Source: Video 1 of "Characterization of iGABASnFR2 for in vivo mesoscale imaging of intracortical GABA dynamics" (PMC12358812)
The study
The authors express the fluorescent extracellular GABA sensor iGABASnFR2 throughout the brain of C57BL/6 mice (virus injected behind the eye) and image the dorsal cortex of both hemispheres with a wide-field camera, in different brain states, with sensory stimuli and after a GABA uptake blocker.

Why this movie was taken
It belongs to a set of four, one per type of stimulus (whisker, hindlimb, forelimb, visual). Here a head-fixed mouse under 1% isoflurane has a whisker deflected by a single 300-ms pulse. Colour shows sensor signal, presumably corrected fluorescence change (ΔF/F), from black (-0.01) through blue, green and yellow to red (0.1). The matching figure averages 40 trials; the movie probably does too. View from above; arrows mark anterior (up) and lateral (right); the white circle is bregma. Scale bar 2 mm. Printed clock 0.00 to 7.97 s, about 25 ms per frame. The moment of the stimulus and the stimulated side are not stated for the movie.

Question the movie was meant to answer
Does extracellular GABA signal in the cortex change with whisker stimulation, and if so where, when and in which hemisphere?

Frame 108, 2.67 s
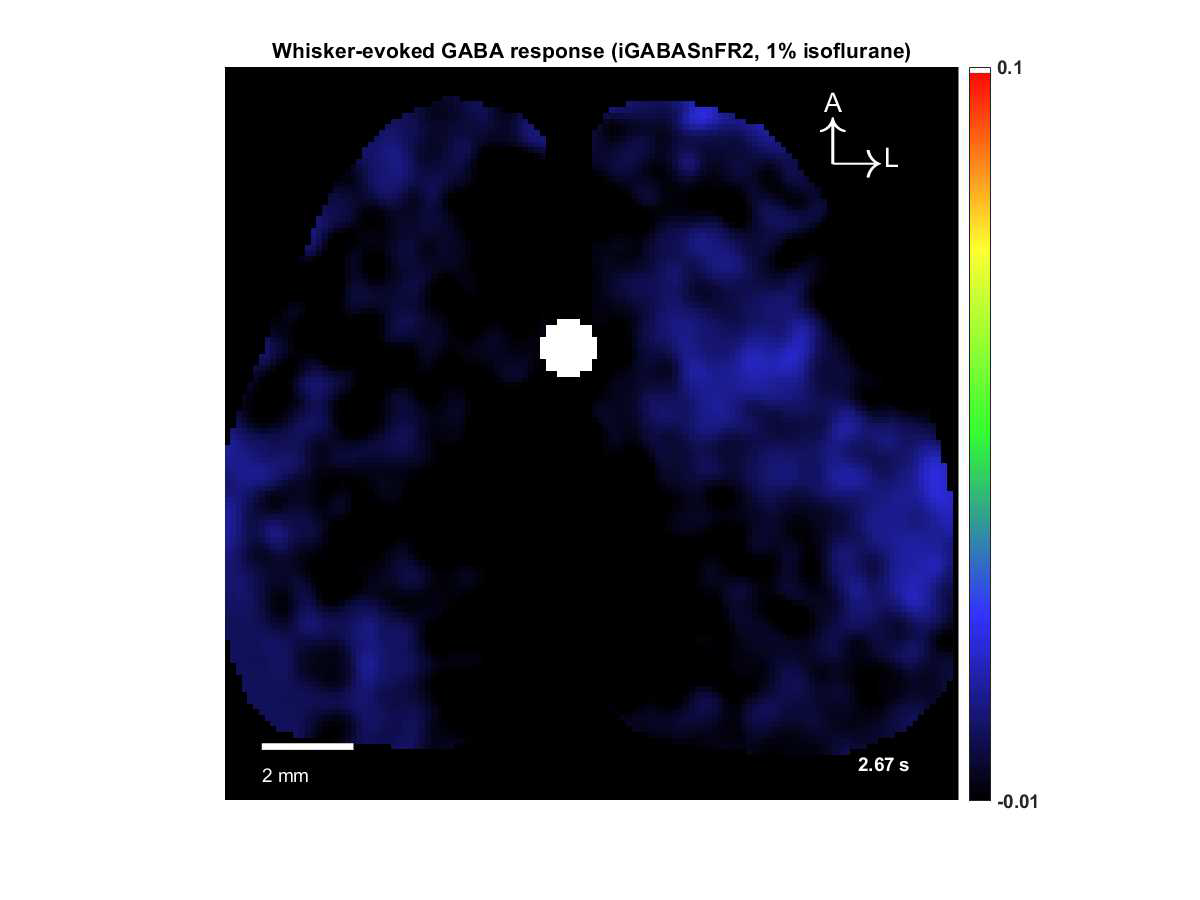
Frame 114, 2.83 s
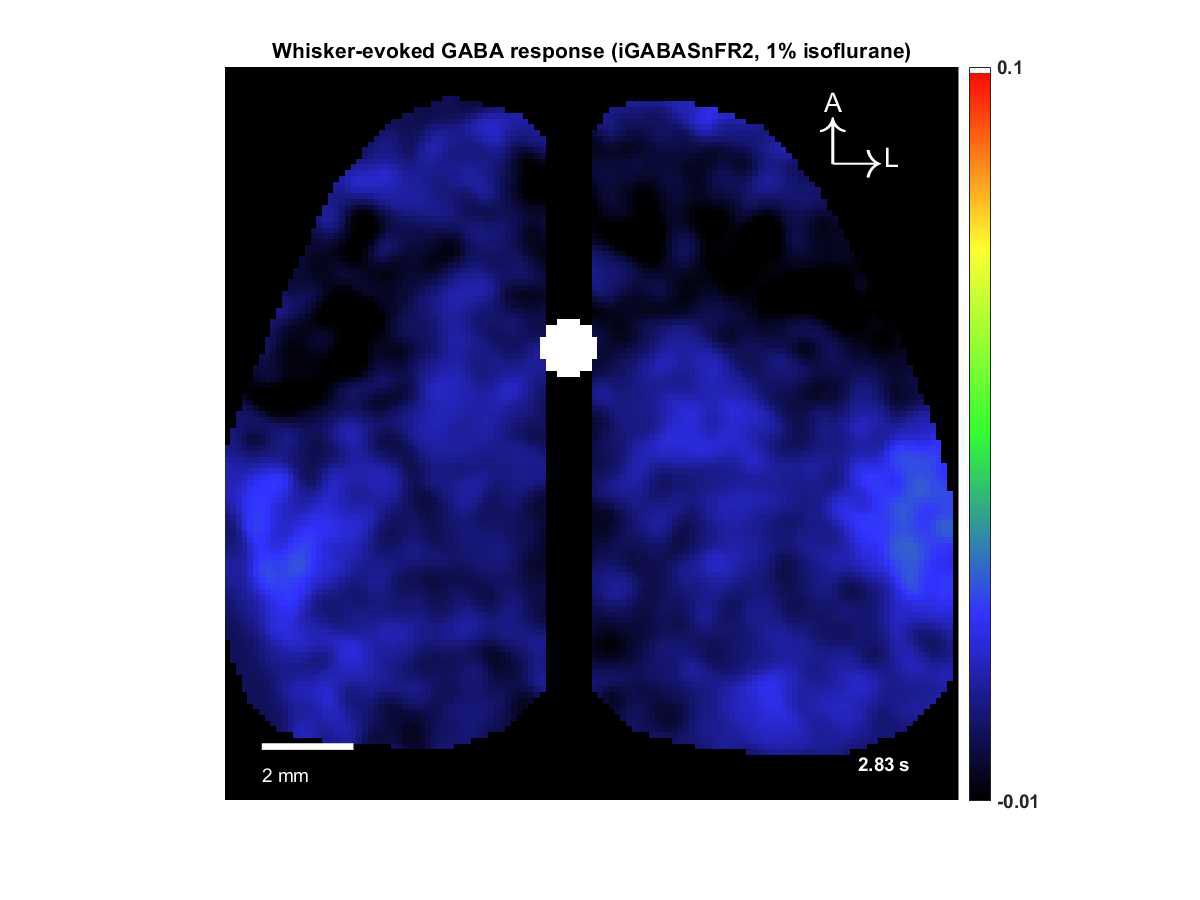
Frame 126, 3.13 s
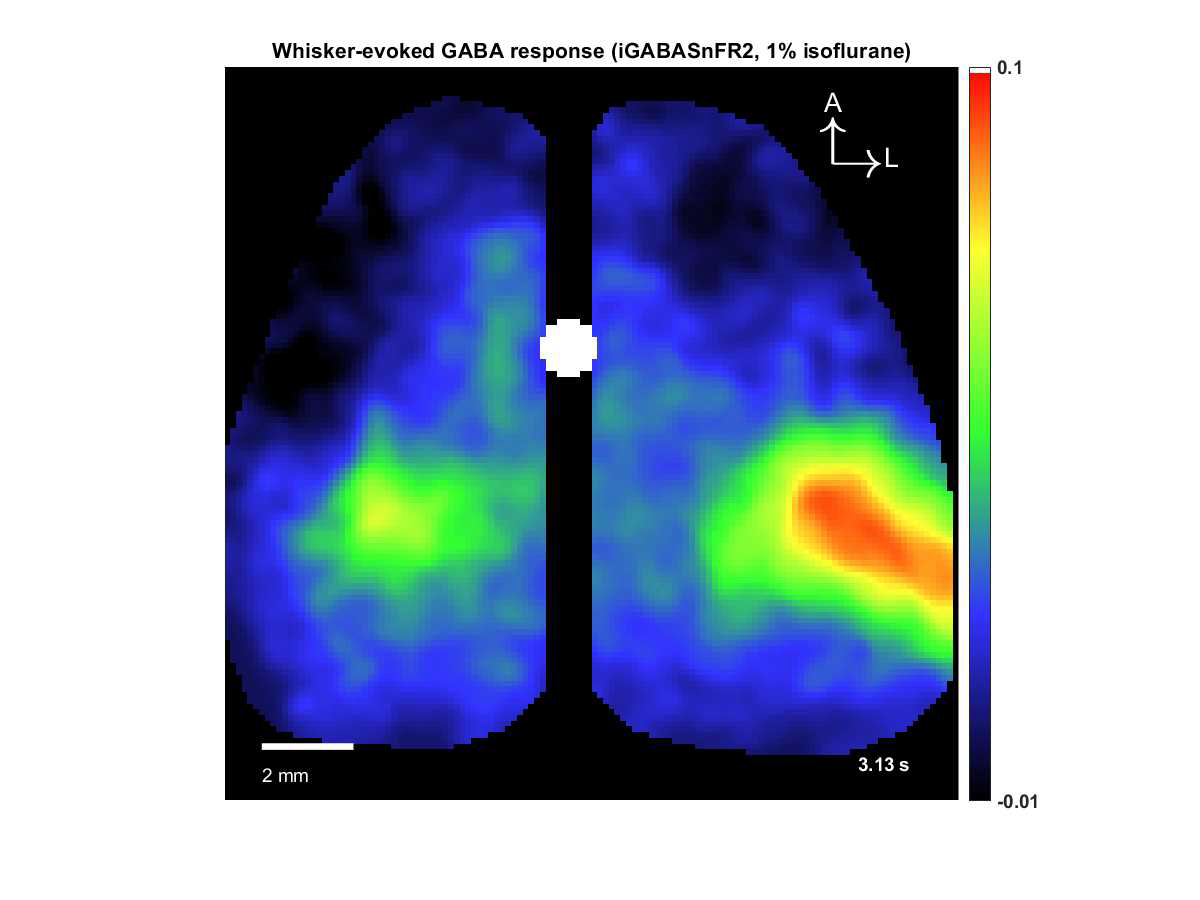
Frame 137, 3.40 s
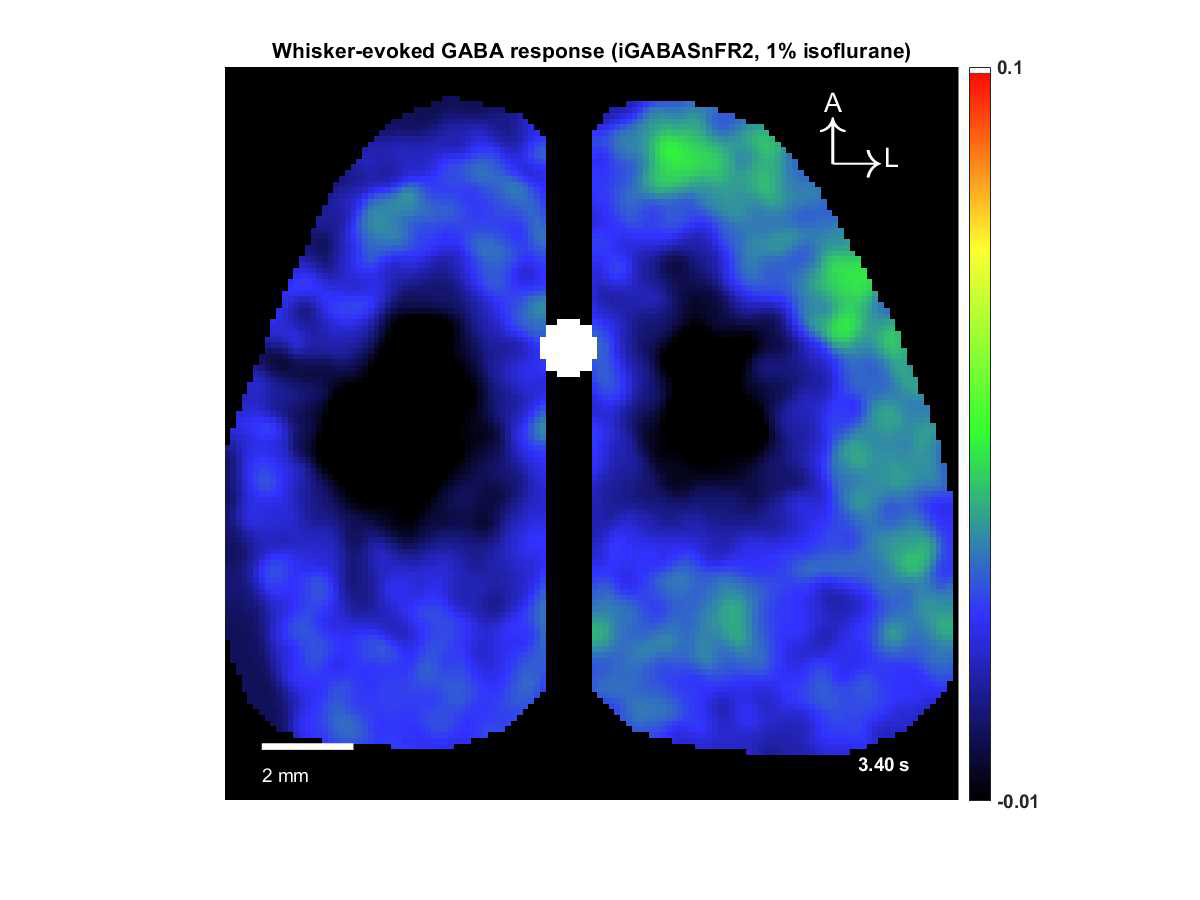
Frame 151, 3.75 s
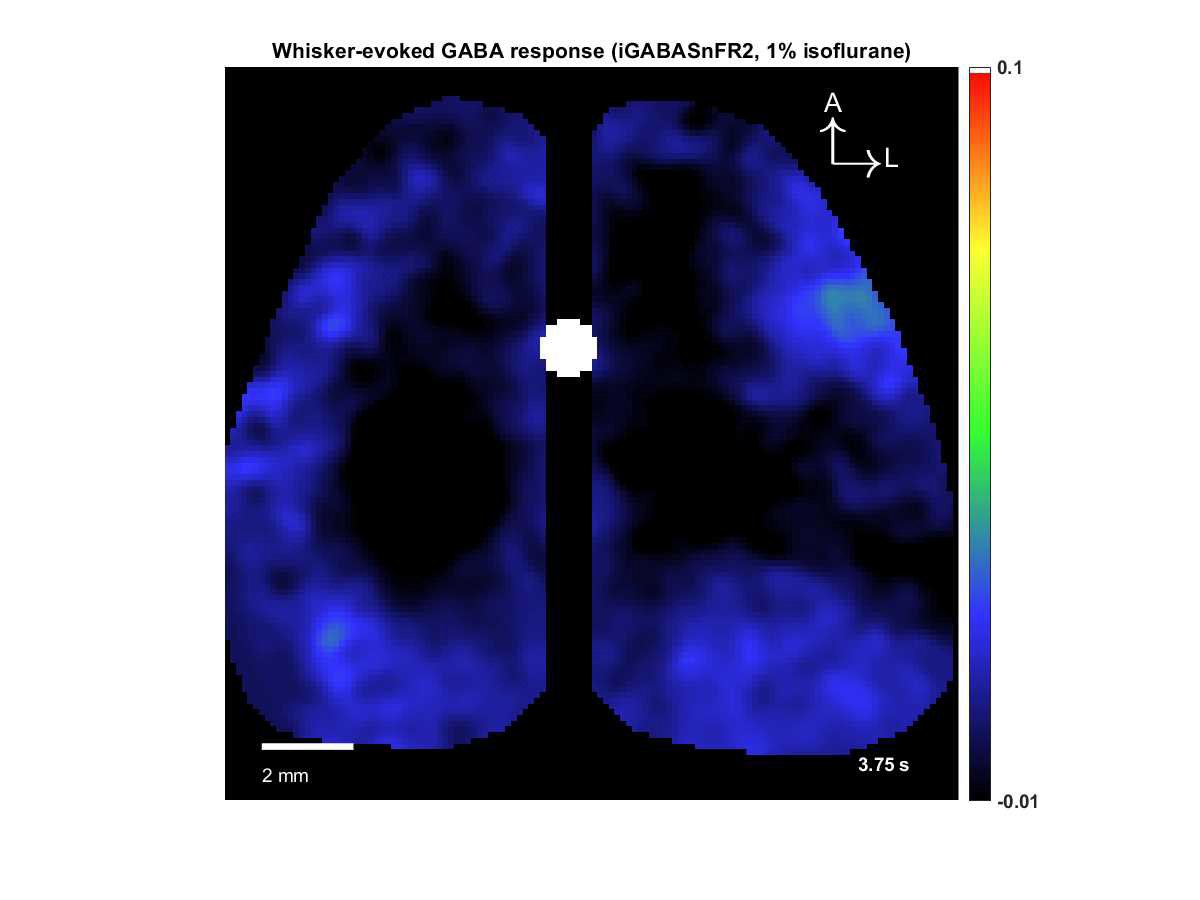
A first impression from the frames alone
The weaker hemisphere responds at a non-mirror site, medial to the barrel homologue. Seen: the left focus reaches about 6-7% clearly closer to the midline than the right maximum, at a similar distance behind bregma, while the mirror barrel site gains only about 1%. It appears within about a frame or two of the right side and clears sooner. Known: callosal axons can carry sensory activity across. Inference: a simple homotopic barrel-to-barrel relay does not predict this; posterior parietal association cortex, trunk cortex, a heterotopic callosal target or bilateral thalamic input might. Asymmetric head tilt or uneven sensor expression could also shift it.

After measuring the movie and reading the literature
Same-side whisker GABA peak lies nearer midline
In one 40-trial average movie, moving a whisker raised the GABA signal on the same side of the brain at a spot about 1.1 mm closer to the midline than the mirror image of the main whisker spot, while that mirror spot itself responded only weakly.

What could not be tested comes first: there is one whisker movie, with no atlas registration, opposite-side stimulation or silencing. Position is seen; area, route and cause are not.

A whisker deflection should first drive the opposite barrel cortex, and it does: the right hemisphere lights up at its lateral edge just after the stimulus label and peaks at ML 3.03, AP -1.93 mm. The question is what the left, same-side hemisphere does.

The observation holds, in 1 of 1 whisker movie. The left response has one focus, +6.4%, at ML -1.92, AP -1.98 mm: level with the right maximum but 1.11 mm closer to the midline. The mirror of the right maximum gains only 2.1%, a rise just above its own spontaneous ones; the mirror of the right onset zone gains nothing, although both sites fluctuate normally at rest. The left focus's rise exceeds any off-stimulus rise in that hemisphere. Distances use the stated 8.6-mm field; the printed bar is about 1.9 times too short.

Two results qualify it. The right counterpart of the left focus gains equally, about 6.5%, so this may be a bilateral parietal response plus a one-sided barrel response. Against that, the right profile has no separate medial bump and its counterpart half-rises later, at 89 against 75 ms, as barrel spread would give. And the two main foci half-rise at 75 and 73 ms, inseparable after 5-Hz filtering; the focus's lateral edge even reads 62 ms, giving no support to a slow callosal relay.

Geometry is unlikely but not excluded. Hindlimb foci mirror within 0.17 mm, while forelimb and visual same-side foci lie 1.0 and 0.88 mm too far back, 2 of 3 other movies. A single yaw and shift fits badly. Roll is untested: the script failed, and hand arithmetic suggests about 0.3 mm. The hindlimb mask differs somewhat, so that landmark may be from another session. The barrel map of Fig. 6c has a rather medial left partner too.

The paper prints the focus in Fig. 2a but the passages read do not discuss its position; they cite callosal transmission. Fig. 3b shows a medial same-side patch awake but not in its anaesthetised example.

Voltage imaging already showed ipsilateral whisker responses not confined to barrel cortex, and barrel output crosses broadly. What remains new is a focal medial GABA peak with a weak homologue in one averaged movie: a new case of a known kind.

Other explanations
1. Head yaw, misplaced midline or roll: about 0.2 as main cause. Against: yaw should shift foci along AP, yet the whisker AP mismatch is 0.05 and hindlimb 0.07 mm; best yaw fits leave 0.34-0.87 mm unexplained. For: forelimb and visual foci are displaced, and yaw fits of 6-7 degrees are not zero; the hindlimb mask differs (IoU 0.935; visual 0.992, forelimb 0.988), so that landmark may be another session or mouse; the barrel seed map in Fig. 6c also has its left partner rather medial, by eye. Roll: hand arithmetic suggests about 0.3 of the 1.11 mm; the scripted test failed, so roll is untested.
2. Heterotopic callosal drive from right barrel to left parietal cortex: about 0.2. Anatomy allows it. Against a slow relay: the left does not measurably lag, and its lateral edge half-rises at 62 ms, before the right maximum at 73 ms, though ongoing activity and filtering blur this.
3. Posteromedial edge of left barrel field or a generalised ipsilateral somatosensory response: about 0.1. Left and right hindlimb sites also gain about 3%, so some response is generalised.
4. Noise, ongoing wave, uneven expression or dead edge: about 0.05. The rise exceeds all off-stimulus rises and the mirror site fluctuates normally. A falling ongoing wave at stimulus time may distort small gains. Figure S2 shows no comparable response with cpSFGFP.

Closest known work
Nearest: PMC6086870 (passages opened): bihemispheric genetically encoded voltage imaging of whisker air puffs, atlas-registered. Same: the authors expected a homotopic ipsilateral echo and found the initial ipsilateral response not confined to barrel field. Differs: theirs had similar amplitude across the whole somatosensory cortex, including ipsilateral barrel field (about 8 ms later in the wakening condition); voltage, not GABA. Left as new: a focal medial peak with a weak barrel homologue, in a GABA signal, in one movie.
PMC11469677 (passages opened): layer 5 IT neurons of barrel/secondary somatosensory cortex project strongly to large parts of contralateral cortex; anatomy only. Its layer 2/3 neurons had somatosensory cortex as only major contralateral target, which speaks against a layer 2/3 heterotopic route.
PMC12436497 (opened with ipsilateral/callosal words, no match; abstract): whisker map in the rostrolateral visual area.
PMC5958066, PMC12059120 (search openings only, not opened): whisker-responsive parietal neurons.

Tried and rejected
Printed scale bar as ruler (wrong scale; offset recomputed from the stated field). First peak-finder was captured by the bregma dot and scale bar; repeated with those masked. Single yaw and shift for all stimuli (poor fit). Scripted roll model found no root and gave no result; the frame-by-frame position check in the same script did not run. Timing as a test of callosal relay: unresolved. My earlier wording that the barrel homologue is 'almost silent' was dropped: its rise (3.0%) just exceeds spontaneous rises (2.5%). Searches 31-34 returned nothing pertinent, so absence in print is weakly tested.

